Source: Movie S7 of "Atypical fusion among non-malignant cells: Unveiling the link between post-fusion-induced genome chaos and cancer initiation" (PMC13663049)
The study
The authors co-culture two populations of the human breast epithelial line M13SV1, one with H2B-GFP and one with H2B-mCherry, select double-fluorescent hybrid clones arising from spontaneous fusion, and follow them from early (4-6) to late (20-22) passages.

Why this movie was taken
It appears to belong to the live-cell tracking of single hybrid cells and their progeny. It is a single panel overlaying phase contrast (grey) with nuclear fluorescence: H2B-GFP green, H2B-mCherry orange-red, both together yellow to orange. H2B marks chromatin. A black arrow in the first frame marks one cell. The format fits the Incucyte recordings (20x objective, one scan every 15 min, up to 72 h, after release from a double thymidine block), but the movie's own interval is not stated and no clock is seen in the supplied frames. The clone and passage are not given. The scale bar reads 200, with no unit printed (probably µm), and looks cut off at the left edge.

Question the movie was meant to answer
What happens to the marked hybrid cell and its nucleus during the recording?

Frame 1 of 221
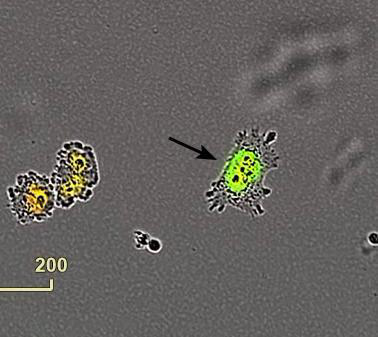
These are hybrids of human breast epithelial cells: two M13SV1 cells merged their membranes, pooling cytoplasm and bringing two genomes, and typically two centrosome sets, into one cell. After fusion, parental nuclei can stay separate or combine, usually when a shared mitosis gathers both chromosome sets. Each later division must then share out a roughly doubled genome, and in other polyploid cells extra centrosomes can cause multipolar spindles, missegregation or failed cytokinesis. H2B sits in nucleosomes, so the two tagged versions let us follow chromatin from both parental lines through these events.

The marked hybrid is in interphase: its chromatin fills one large, smooth oval nucleus with several dark, probably nucleolar, gaps and no condensed chromosomes. H2B-GFP dominates, with H2B-mCherry overlapping most clearly centrally, so both histones apparently share one nucleus; their ratio reports expression as well as ancestry, not genome content. The cell is attached but only partly spread, its edge bearing short, knobby protrusions. If this is the thymidine-release series, it may be held near the G1/S boundary, which a still frame cannot show. Nearby hybrids carry a more balanced or mCherry-rich mix and are compact with knobbly edges; one body contains two nuclear signals, either a binucleate cell or two tightly apposed cells.

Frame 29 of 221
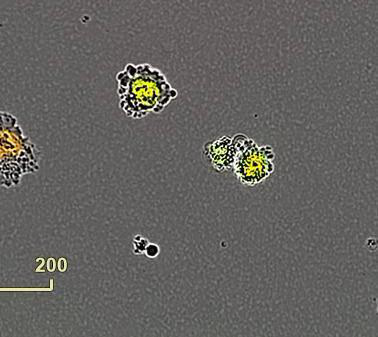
The hybrids are migrating in interphase, and none visibly divides. The mCherry-rich cell and its neighbour separate, with thin strands between them as they part. A fibrous strand then hangs from the mCherry-rich cell, swings from one side to another and floats free, so it is probably a captured cell remnant and not a retracting tail. The neighbour's paired nuclear signals travel together inside one outline, so it is better read as one cell with two nuclei or one bilobed nucleus than as two apposed cells.

The marked hybrid gradually draws in its edge, keeping one bright nucleus without a clear metaphase plate or separating chromatin. Its H2B balance shifts meanwhile: the displayed H2B-GFP falls by about 30% while H2B-mCherry stays level, so the two become nearly equal. Bleaching or changed expression could do this, and the display is uncalibrated. A smaller, granular cell with weak H2B-GFP drifts in from a distance at frame 23, lies clear of the hybrid at 24, touches it by 25 and swings to its other side. It is therefore an arrival and not a daughter; its granularity suggests a dying cell, which nothing here tests. Contact alone does not show fusion. The marked hybrid's rounding could mean weaker adhesion, stress or approaching mitosis.

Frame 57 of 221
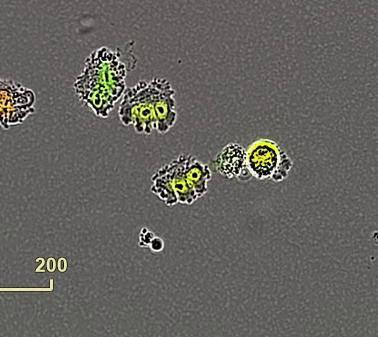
The hybrid lying between the mCherry-rich cell and the marked cell completes a bipolar division. It rounds by frame 31, shows compact, bar-like chromatin at 33-34, probably near metaphase, and is furrowed in two by 36. The flattening daughters carry both histones. As they crawl apart, a thin bridge stretches between them, then breaks after frame 51, leaving a stub on one daughter. It is probably the cytokinetic bridge awaiting abscission; no H2B is visible along it, which argues against a thick chromatin bridge but cannot exclude a fine one. Each daughter ends with two ring-like H2B signals, which may be separate nuclei, lobes, or one nucleus surrounding two large nucleoli.

The marked hybrid does not divide visibly. It rounds, repeatedly pushing out small lobes, and shows no clear plate. It stays mostly spherical for over twenty frames, several times its neighbour's five-frame mitosis, which favours poor adhesion, although a delayed mitosis is possible. The one granular cell still clings to it. The mCherry-rich cell also rounds for several frames and flattens again, smaller, possibly after dividing with a sister out of view, and a GFP-rich cell has migrated in.

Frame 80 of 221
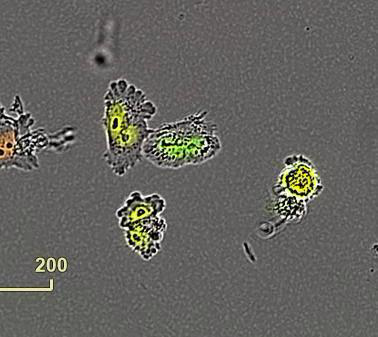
The marked hybrid still does not divide. It stays mostly rounded with patchy central H2B and no metaphase plate, yet repeatedly puts out and withdraws small lobes at its edge. A dark, nucleolus-like gap shows through its H2B around frames 58-62. Both favour a poorly attached interphase cell over ordinary mitotic rounding, although the halo hides much of the chromatin and an arrested mitosis remains possible. The granular, weakly GFP-positive cell stays attached and swings around it without visible merging. A drifting fibrous strand sticks to the hybrid at frame 71, swivels, and ends projecting beside the granular cell like a stalk, so it was captured and not grown.

The two recent daughters now behave differently. One spreads broadly behind lobed protrusions, keeping two H2B domains that still abut. The other stays compact and crawls over the small dark bodies, which leave with it; the round one shows at its margin several times, so it is stuck to the cell's surface. Its two H2B signals end more widely separated, strengthening but not proving a binucleate or bilobed state. The GFP-rich cell migrates around the spread daughter, making and losing contact, but their differing H2B mixes stay separate, so there is no sign of fusion.

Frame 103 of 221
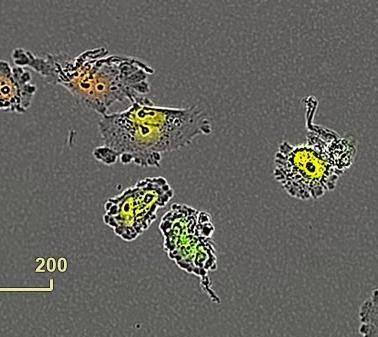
The marked hybrid re-adheres and spreads without dividing. From a rounded start it puts out a ruffled margin, and its H2B resolves into one oval nucleus around a dark gap, probably a nucleolus. This weakens the arrested-mitosis reading and favours an interphase cell that was poorly attached. The granular cell and the captured fibrous strand swing around it without visibly merging.

The spread daughter polarises: its nuclear region sits against a smooth, increasingly concave edge, probably an actomyosin cable taut between adhesions, while lobes extend opposite. Its H2B domains now show a dark cleft, so two abutting nuclei or one deeply folded nucleus remain possible.

The mCherry-rich cell, its nucleus holding several likely nucleoli, carries a long fibrous remnant for a dozen frames, loses it, and then touches this daughter; a similar cell appearing behind it could be the suspected sister. The compact daughter and GFP-rich cell touch, then part with distinct H2B mixes, so fusion is not evident. The dark body passes from the first to the second, as expected for something stuck to the cell surface.

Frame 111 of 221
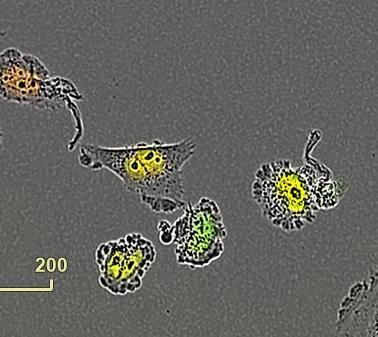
The spread daughter turns its polarised shape into a fan. Its smooth, taut edge becomes the rear as a broad lamella advances on the opposite side, but its nucleus moves less than half a nuclear width relative to its neighbours, so this is polarised spreading more than net crawling. Actin assembly probably drives the front while actomyosin tension holds the rear between two adhesive corners. Its abutting H2B domains rotate together, their cleft turning from roughly parallel to that rear edge to steeply across it. This suggests mechanical coupling, but fits either two nuclei or one folded nucleus. The lamella ends touching the GFP-rich cell, with no visible H2B mixing.

The mCherry-rich cell breaks contact and leaves, still bearing fibrous strands that change direction abruptly and so are probably attached remnants and not a trailing process. The compact daughter and GFP-rich cell touch and part twice, keeping their histone mixes. A dark body shifts around the GFP-rich cell's margin, consistent with surface-bound debris.

The marked hybrid stays spread and in interphase, with one nucleus, one dominant nucleolus-like gap and radial lobes. The granular cell and the stalk-like strand stay attached, so adhesion has recovered without division or visible fusion.

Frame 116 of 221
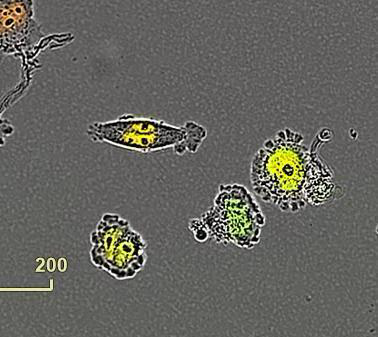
The spread daughter loses its broad front and becomes a two-ended spindle, so its fan polarity did not last. Its lamella first narrows to one corner, then lets go and leaves a thin retraction fibre, while the body pulls back toward the formerly taut rear edge. Small lamellae now work at opposite tips, probably in a tug-of-war between adhesions. Its H2B domains stay paired, with the cleft now along the cell's long axis; their brighter signal probably reflects a narrower, thicker cell rather than more histone.

The GFP-rich cell leaves this daughter and migrates to the marked hybrid's edge, its nucleus near a lobed front and the dark body trailing at its rear. Their H2B mixes remain distinct.

The compact daughter bunches up briefly, then shows two H2B domains again, without a plate or separation. The marked hybrid stays spread with one interphase nucleus and a prominent probable nucleolus, the granular cell still attached. Its nucleus clearly broadens as the cell flattens; flattening alone could account for this so far.

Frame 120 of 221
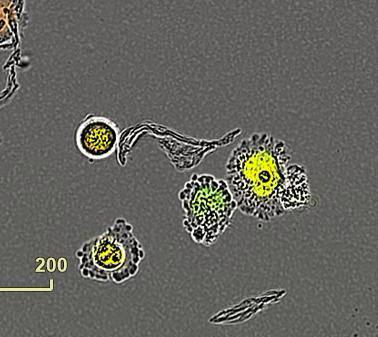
The spread daughter now gives up its adhesions and rounds, so the two-ended spindle was a brief stage. Its tips withdraw in turn, leaving fine retraction fibres, and it becomes a sphere within about three frames. Its paired H2B domains give way to one coarse, patchy disc, without a plate. Mitotic entry is probable, with cortical actomyosin stiffening as chromatin condenses, but simple detachment could look similar. The compact sister also thickens around its H2B while keeping a lobed skirt, so it has not fully rounded.

The GFP-rich cell draws in its rear and presses against the marked hybrid. Its H2B lies toward the contact, but the histone mixes stay distinct. The hybrid remains in interphase with its prominent probable nucleolus. The stalk-like strand beside the attached granular cell swings in against the hybrid's margin and is no longer distinct.

Two thin, fibrous bodies without visible H2B arrive abruptly. Their quick displacement and rotation suggest drifting cell remnants or anucleate fragments, like the strand already captured by the hybrid.

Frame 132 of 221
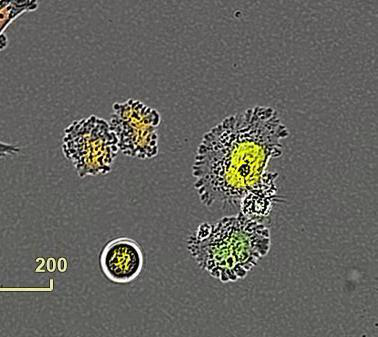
The spread daughter's rounding proves mitotic: after about five frames as a sphere with patchy H2B it becomes two cells between frames 123 and 124, without a resolvable metaphase plate, 88 frames after its own birth. The two cells re-spread joined by a thin, H2B-free strand, probably the cytokinetic bridge, which is no longer distinct once they touch again. So its paired H2B domains did not prevent a two-way division. Separate nuclei could have pooled chromosomes on one spindle, but a lobed nucleus explains it more simply, especially as one new daughter again shows an elongated, apparently two-part signal. Equal chromosome sharing cannot be judged.

The compact sister follows a few frames later, drawing in its skirt until fully round. Its H2B becomes coarser and patchier, making mitotic entry probable, with sisters roughly synchronous.

The marked hybrid remains in interphase but polarises, its nucleus beside a taut, straight edge opposite a broad lamella. That nucleus now covers about 1.6 times its area at frame 111, yet its displayed H2B has not dimmed as simple flattening should make it, so chromatin content may be rising. The GFP-rich cell slides around it, leaving the granular cell between them; their histone mixes stay distinct.

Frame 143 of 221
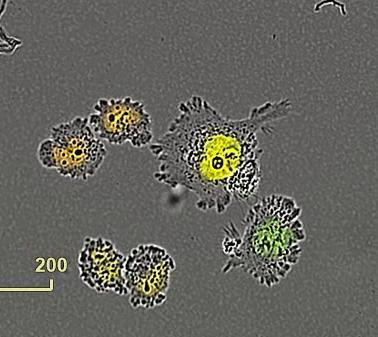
The compact sister completes its mitosis. The sphere becomes two touching cells between frames 132 and 133, nine frames after the other sister and 97 frames after their birth, again with no resolvable metaphase plate; both quickly flatten with H2B-GFP and H2B-mCherry. Both cells of the earlier pair have thus divided in two, though equal genome sharing remains unproven. The slightly older pair of daughters, their thin strand briefly visible again, now show broad H2B areas around several round gaps, probably nucleoli reassembling in early G1. The "two-part" signal I noted in one daughter has become one nucleus, which favours transient lobing.

The marked hybrid stays in interphase, its nucleus widening a little further, while its fan shape breaks up: a long process extends on the formerly taut side, other lobes spread, and its front reaches a new daughter. The granular cell loses its bright, raised outline and lies against the hybrid's nucleus, which shows new creases. Flattening or overlap could explain this; engulfment or fusion is possible but unproven. The GFP-rich cell pulls away, its H2B still distinct.

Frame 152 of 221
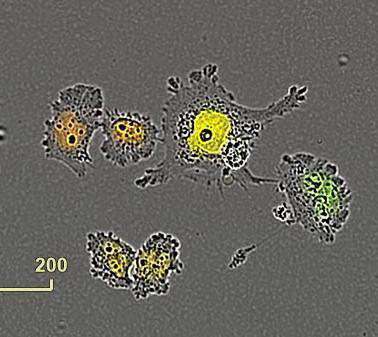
The GFP-rich cell now pulls free of its own rear. While its body crawls away, the rear draws out into a long tapering tail; one frame later the body has rounded up and the tail tip stays stuck as a small clump on a hair-thin thread. Contraction probably outpaced adhesion release, leaving a tethered piece of cytoplasm. No H2B is visible in it, so this is not division.

The marked hybrid stays in interphase, with one nucleus and one dominant probable nucleolus, and extends several processes, one reaching the GFP-rich cell without visible histone mixing. A crease along its nucleus comes and goes, probably reflecting cytoskeletal forces or pressure from the granular cell. That cell regains a bright, rounded outline, which weakens my suggestion of engulfment or fusion.

The youngest daughters stay side by side as round, nucleolus-like gaps become clear in their chromatin, matching early G1 in the older pair. One of that older pair spreads a lamella, while its sister touches the hybrid.

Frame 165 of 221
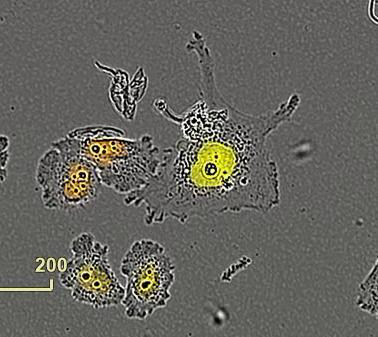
The marked hybrid stays in interphase and reverses its polarity. It first pushes a broad lobe away from the young daughters, which collapses into a long, narrow tail as a wide lamella spreads on the opposite side. The granular cell crosses its nucleus: granules overlie the H2B briefly, then the cell reappears on the far side with its stalk, while the nucleus keeps one dominant probable nucleolus. It was therefore probably riding on the surface, further weakening my engulfment or fusion suggestion.

The GFP-rich cell migrates almost out of view. Its tether is no longer visible, yet the H2B-free tail piece stays put, now probably severed. A second granular clump it dropped ends up at the hybrid's margin and then nearer its nucleus, perhaps carried by rearward actin flow or being engulfed.

One older daughter becomes a fan, its nucleus against the rear edge as in its mother, with a fibrous body stuck there. It moves past its sister to touch the hybrid; their histone mixes stay distinct. The youngest daughters flatten and begin to part.

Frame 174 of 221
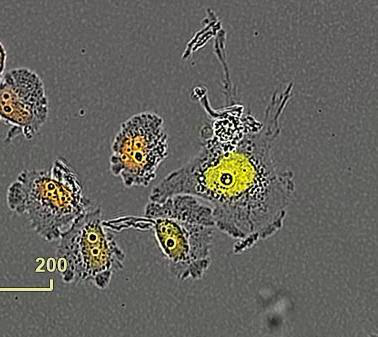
The marked hybrid stays in interphase and keeps turning over its adhesions: one side lobe thins to fine residual strands and another margin pulls in to a concave edge, while its lamella keeps working opposite the tail. A dark clump at its nuclear border crosses over the single nucleus toward the tail side, then is lost from view; rearward actin flow probably carries it on the upper surface, though internal transport is possible.

The older sisters part as the fan-shaped one loses its front, briefly re-polarises and becomes compact. The wrinkled mass between them is probably one of the drifting fibrous bodies, which sticks to both and ends on the other sister.

One youngest daughter polarises, its nucleus against the rear edge, and spreads a lamella up to the hybrid without visible histone mixing. The strand now linking it to its sister appears after they had separated, so it is more likely another fibrous body than a cytokinetic bridge. An mCherry-weighted cell enters.

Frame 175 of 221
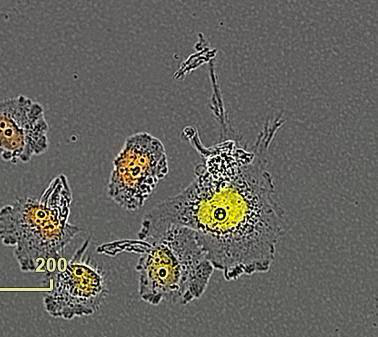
The linking strand now ends free beyond one of the youngest daughters while staying fixed to the other, so it was a fibrous body stuck to the cell surface, as I suspected, and not a cytokinetic bridge. All the cells appear displaced together, which is mostly a stage shift; relative to their neighbours, they move little.

The released sister has polarised: its nucleus now lies against a smooth rear edge that leaves a retraction fibre, while a lamella spreads away from its sister, probably driven by actin assembly opposite a contractile rear. The daughter touching the hybrid does the reverse. Its taut rear edge relaxes into small lobes, its nucleus becomes more central, and the raised border with the hybrid flattens; their H2B mixes stay distinct.

The marked hybrid remains in interphase, its nucleus and dominant probable nucleolus unchanged. Its tail and granular companion persist, while its ruffled front runs onto the piece of cytoplasm that the GFP-rich cell left behind, which now lies within the margin.

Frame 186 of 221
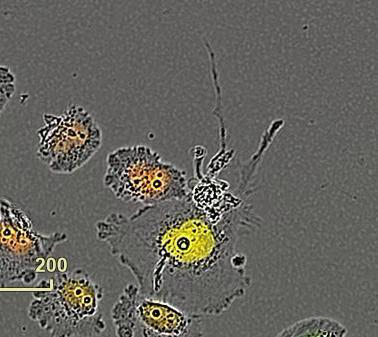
The marked hybrid turns and starts crawling in interphase. Its front lobe first extends into a broad sheet, which then collapses on one side, leaving a comb of retraction fibres. Meanwhile a new lamella widens toward the youngest daughters and the nucleus follows, while the tips of its tail and side strand stay put. Actin-driven advance is probably outpacing adhesion release. Its single nucleus and dominant nucleolus-like body show no sign of mitosis.

The cytoplasmic piece abandoned by the GFP-rich cell, overrun by the hybrid's margin, crumples into a round dark clump that ends beside the retreating side. A wrinkled clump travels along the tail from tip to body, and the daughter's fibrous body ends up reaching the hybrid's nuclear border. These movements suggest surface cargo drawn by rearward membrane-actin flow, though tail retraction or uptake is possible.

That daughter re-polarises, its nucleus against a taut edge facing the hybrid and its lamella pointing away, before the hybrid's advancing sheet reaches it. The compact older daughter stretches to the granular cell beside the hybrid. Histone mixes stay distinct, so contact has not produced visible fusion.

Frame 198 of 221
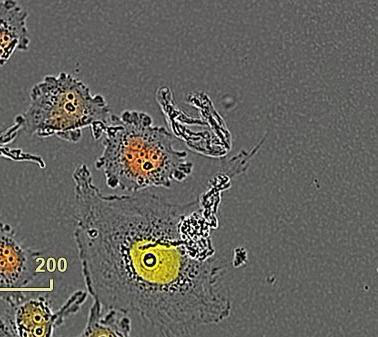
The marked hybrid finally gives up its old rear adhesions while crawling on in interphase. Its long tail shortens steadily, and it and the side strand thin to faint residues, so contraction has probably overcome adhesion there. At the front, one lamella collapses into a comb of retraction fibres, re-extends as an arm that reaches one of the older daughters at frame 191, and withdraws before a broad sheet re-forms.

The fibrous body that reached the nuclear border sweeps over the H2B and ends along the nucleus's rear side, beside the still-attached granular cell. This favours surface transport by rearward flow and suggests that some "creases" I described were overlying fibres. The dark clump stays behind as the margin retreats, so it was not internalised.

A GFP-rich cell, perhaps the earlier one, touches the hybrid's side process and leaves without visible H2B mixing. The other older daughter, which now shows the stronger H2B-mCherry, meets the mCherry-weighted cell that entered earlier, and they stay linked by a fibrous strand. The hybrid still has one nucleus, one dominant nucleolus-like body and no mitosis.

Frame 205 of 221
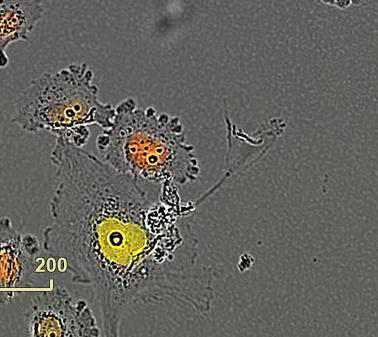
The marked hybrid shifts its advance toward the mCherry-rich older daughter and the cell beside it, and stays in interphase. The broad sheet opposite them collapses first, leaving fine retraction fibres, and later partly re-spreads. Meanwhile the concave margin facing these neighbours fills out until its lamella reaches them, and the nucleus follows. This probably reflects a switch of dominant actin assembly to that side.

The fibrous body, still hinged at the granular cell, sweeps across the H2B to the side away from the new front. That fits rearward flow redirected by the change of polarity, though the nucleus sliding beneath it could contribute. The nucleus becomes notched but remains single, with the same nucleolus-like body.

The granular cell's stalk swings from the old residue to the mCherry-rich daughter, while a fine thread to that residue straightens, probably under tension as the hybrid pulls away. The daughter and its neighbour, the cell that entered earlier, now touch directly as the neighbour spreads outward. A drifting wrinkled mass overlaps the daughter in only one frame, so it did not lastingly adhere. Histone mixes stay distinct.

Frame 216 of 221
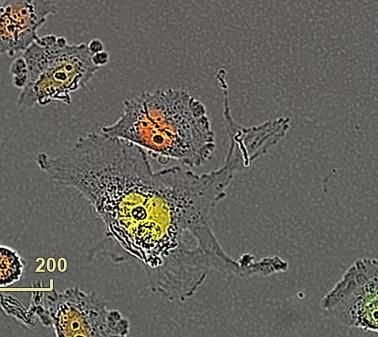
The marked hybrid stops crawling as a broad sheet and becomes a multi-armed cell, still in interphase. It frees the trailing process opposite its two neighbours, then regrows toward two old anchorage sites: one lobe reaches the abandoned dark clump, and another margin joins the branched residue. The sheet beside the neighbours becomes a taut edge with retraction fibres, then a narrow point. Actin assembly and contraction are probably competing between scattered adhesions.

The granular cell shifts onto the nucleus and loses its raised outline. Its stalk appears to separate, then reaches the nuclear border and is no longer distinct. Inward surface flow or nuclear sliding fits best; uptake remains possible, and fusion is unproven. The nucleus stays single, with its dominant nucleolus-like body.

The mCherry-rich older daughter parts from the cell that entered earlier. It forms a taut rear facing the hybrid and a lamella opposite, yet the hybrid regains contact without visible histone mixing. At the edge of the field a cell that is probably her sister rounds, about 92 frames after their birth. That matches the 88 and 97 frames taken by the previous generation, so mitotic entry is likely, though detachment is possible. A GFP-rich cell enters.

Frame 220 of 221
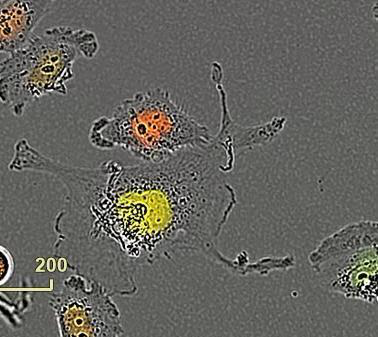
The marked hybrid turns its multi-armed shape into a nearly all-round spread, still in interphase. New lamellae fill the concave bays between its arms: one pushes out past the formerly taut edge, and another bulges between the branched residue and the dark clump. The gap beside the mCherry-rich older daughter also closes. The old attachment sites probably serve as anchors while actin assembly advances the membrane between them. Its single nucleus keeps the dominant nucleolus-like body under granular and fibrous material. A knobbed strand reappears beyond the nucleus from that material, so the stalk was probably obscured rather than taken up.

The mCherry-rich daughter loses its lamella, narrows toward the hybrid and forms a ruffled lobe opposite, reversing polarity. Histone mixes stay distinct. The rounded cell at the field's edge, probably her sister, remains round without visible division.

Thus the marked hybrid has shown no division or nuclear splitting while nearby hybrids divided. Its nucleus now covers roughly 1.5-1.8 times its area at frame 1 and about twice that of a neighbour just before mitosis. A cell that only paused would not need so large a nucleus, so DNA replication without division (an endocycle) fits well; flattening contributes, and arrest with growth is not excluded.

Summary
Fusion combines two parental genomes in one cell, and each later mitosis must share them out. H2B-GFP and H2B-mCherry let us follow that chromatin while actin assembly, adhesion and actomyosin contraction move the cells. The movie prints no clock; at a presumed 15 min per frame, it lasts about 55 h.

The marked hybrid began partly spread (frame 1), stayed mostly rounded from about frame 30 to 80, re-spread by 103, and then flattened and crawled. By frame 220 cell and nucleus were much larger, with one nucleus.

The neighbouring hybrid divided in two at frame 36. One daughter became a fan by frame 111, rounded near 119 and divided at 124; its sister divided at 133. All of these divisions were bipolar, took about five frames from full rounding to furrow, and gave daughters that re-formed interphase nuclei. The daughters' cycles took 88 and 97 frames, or 22 and 24 h at 15 min per frame. The marked cell therefore stayed undivided for about two such cycles while the culture proliferated. Repeated contacts produced no visible histone mixing or confirmed new fusion.

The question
The movie answers the question largely. The marked hybrid survives, moves and enlarges without a visible division (frames 1, 111, 143, 186 and 220). Its single nucleus carries both histones and neither splits nor separates into parental nuclei. The nucleus covers 1.6 times its frame-111 area by frame 132 and about twice by 220, when it is also about twice that of a daughter just before mitosis. Growth of one nucleus without division is what an endocycle (repeated DNA replication without mitosis) would produce. The paper's companion Movie S6, described as an endocycle, likewise shows one nucleus growing about 2.5-fold without dividing.

The granular, weakly GFP-positive body is not a missed daughter: it drifts in from a distance at frame 23, and may be a dying cell.

Two limits remain. The long rounding before frame 103 probably reflects poor adhesion, since the cell keeps pushing out lobes and shows a nucleolus-like gap near frames 58-62, but mitotic arrest followed by slippage (exit without division) is possible and would also leave one nucleus (PMC12871375). H2B at this resolution cannot show chromosome number, DNA replication or the cause of non-division.

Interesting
1. The marked hybrid's nucleus grows without dividing, and several nucleolus-like gaps give way to one dominant gap by frame 103. Endocycling is my leading explanation; arrest or senescence with growth could also do it. Enlargement is clear, though partly flattening. Human nucleoli can merge over hours (PMC6879204), which may explain the single gap. FUCCI, EdU, p21 and β-galactosidase staining, DNA-content measurement and fibrillarin imaging would test it.

2. Its H2B balance moves from GFP-dominated to nearly even within the first 25 frames, because displayed GFP falls while mCherry holds, and drifts only slightly afterwards. The dividing lineage shifts toward mCherry too, more strongly and over the whole movie, whereas a GFP-rich cell does not change. The sisters born at frame 124 start nearly equal and redden together, which argues against unequal inheritance. Changed transgene expression or silencing, or GFP bleaching, could explain this; display scaling could mimic it. Calibrated intensities plus transgene FISH would separate these.

3. Paired H2B domains in one daughter preceded a normal two-way division (frames 111-124). It may have had a lobed nucleus, or two nuclei that shared one spindle. The division is clear, the nuclear arrangement is not. Confocal imaging with lamin, tubulin and centrosome markers would decide.

